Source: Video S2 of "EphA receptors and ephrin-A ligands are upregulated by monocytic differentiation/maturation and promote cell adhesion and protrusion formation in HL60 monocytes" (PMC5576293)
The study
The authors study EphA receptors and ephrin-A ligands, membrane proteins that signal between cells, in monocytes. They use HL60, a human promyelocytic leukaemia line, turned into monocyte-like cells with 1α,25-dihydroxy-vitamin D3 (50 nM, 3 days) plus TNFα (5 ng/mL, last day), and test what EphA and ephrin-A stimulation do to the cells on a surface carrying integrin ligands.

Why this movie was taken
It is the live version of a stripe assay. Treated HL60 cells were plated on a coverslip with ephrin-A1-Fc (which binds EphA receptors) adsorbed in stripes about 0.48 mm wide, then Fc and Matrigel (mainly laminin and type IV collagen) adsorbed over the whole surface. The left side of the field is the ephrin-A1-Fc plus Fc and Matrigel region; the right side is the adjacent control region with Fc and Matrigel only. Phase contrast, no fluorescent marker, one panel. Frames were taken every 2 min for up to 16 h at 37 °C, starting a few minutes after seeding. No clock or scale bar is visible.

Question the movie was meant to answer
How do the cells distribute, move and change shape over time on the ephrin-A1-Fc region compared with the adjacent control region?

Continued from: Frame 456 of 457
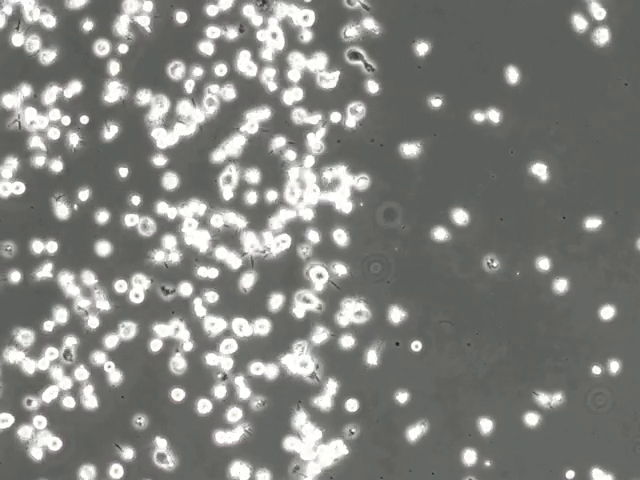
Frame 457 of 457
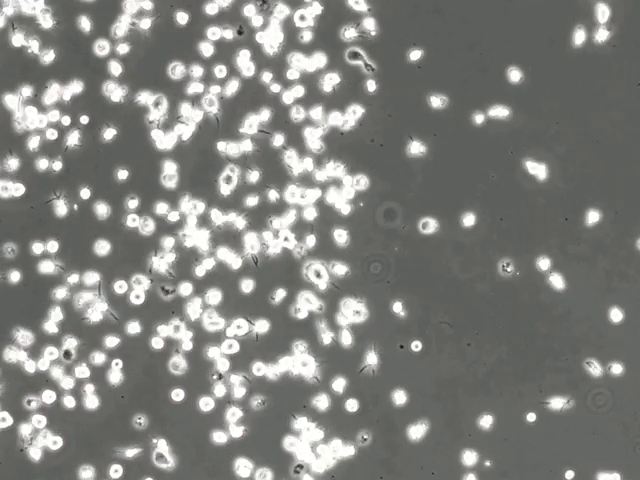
In this last 2-minute step, the cells on ephrin-A1 rearrange quickly but stay in their region, so anchorage probably limits dispersal more than local movement. A streaked chain in the central crowd separates into two groups and the border mass loosens, while the drawn-out oval and several dark-centred cells hold their sites. More cells show thin, dark processes, including a lower border cell now fringed with spikes. These could be new actin-rich protrusions or retraction fibres exposed as cell bodies pull back.

Control cells change shape too: one low cell becomes a thin spindle and a nearby pair draws out with processes, so Matrigel alone supports remodelling. The speckled body shifts by about its own width, still away from the border, while nearby specks stay fixed, but this cannot separate crawling from passive carriage.

The upper border cell barely changes, as in most steps of the past hour, so one more step says little about whether it is inactive or dead. The density border persists to the end, but EphA-dependent anchorage still cannot be separated from initial seeding and crowding.

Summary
Monocyte-like HL60 cells grip laminin and type IV collagen through integrins coupled to actin. Immobilised ephrin-A1 clusters EphA and may add binding or alter that grip. Within minutes of seeding, cells were mostly round and already about 2.4 times denser on ephrin-A1. Both populations were nearly still for the first hour; control cells then sped up about threefold by 3 h 30 min, while ephrin-A1 cells sped up later and less.

From about 4 h 20 min, control cells that reached the border were seen to stop and flatten within minutes. From about 5 h, ephrin-A1 cells gathered into changing groups that flattened, grew spikes or sheets, then rounded up, often at one site. A broad lamella opened by about 8 h and collapsed between 8 h 20 min and 8 h 30 min. From about 7 h 15 min, single round cells also left ephrin-A1, and some returned.

A few control cells stayed attached for hours, but most moved on. At 15 h 12 min the border persisted and the control region had lost about 40% of its cells.

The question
Mostly answered descriptively. Distribution: cells stay denser on ephrin-A1 from frame 1 to 457. Control cells fall from about 48 to 30, while cell cover on ephrin-A1 rises by about a quarter, though clumps hide numbers. Crossings run both ways (inward at frames 132, 142, 312; outward at 225, 270, 296, 432), with no lasting net gain by ephrin-A1. Net exit over the far field edge in the second half probably explains part of the control loss. No pile-up forms at this border, unlike the companion EphA2-Fc movie.

Movement: after 3 h, the typical 2-minute step is about a fifth to a quarter of a cell diameter on control and a tenth on ephrin-A1. Shape: spikes, processes and flattening occur in both regions, but several arriving cells changed shape as they reached ephrin-A1. The movie cannot establish EphA dependence, and crowding may slow cells too.

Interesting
1. Control cells spread on reaching the border (frames 132, 142, 312, 314), one with no neighbour touching it (142). I am confident of the events, not the cause. Immobilised ephrin-A1 strengthens β1-integrin adhesion in PC3 cells, though not in other prostate lines tested (PMC4314628). Blocking EphA or β1 integrin should abolish the response.

2. Spreading reverses without detachment. The border aggregate opens and collapses repeatedly (frames 210–261, 372–392), suggesting that contraction periodically outweighs protrusion. The reversals are certain, the mechanism is not. Imaging LifeAct and paxillin reporters, with ROCK or myosin II inhibition, would test it; retained adhesions should outlast each collapse.

3. A few control sites stay occupied from start to end: a spiked cell beyond the upper border, a round cell beyond the lower border, and a low pair. They may be more fully differentiated or express more integrin, which is a guess. Tracking followed by staining for CD14, CD11b and EphA, with a viability dye, would test it.

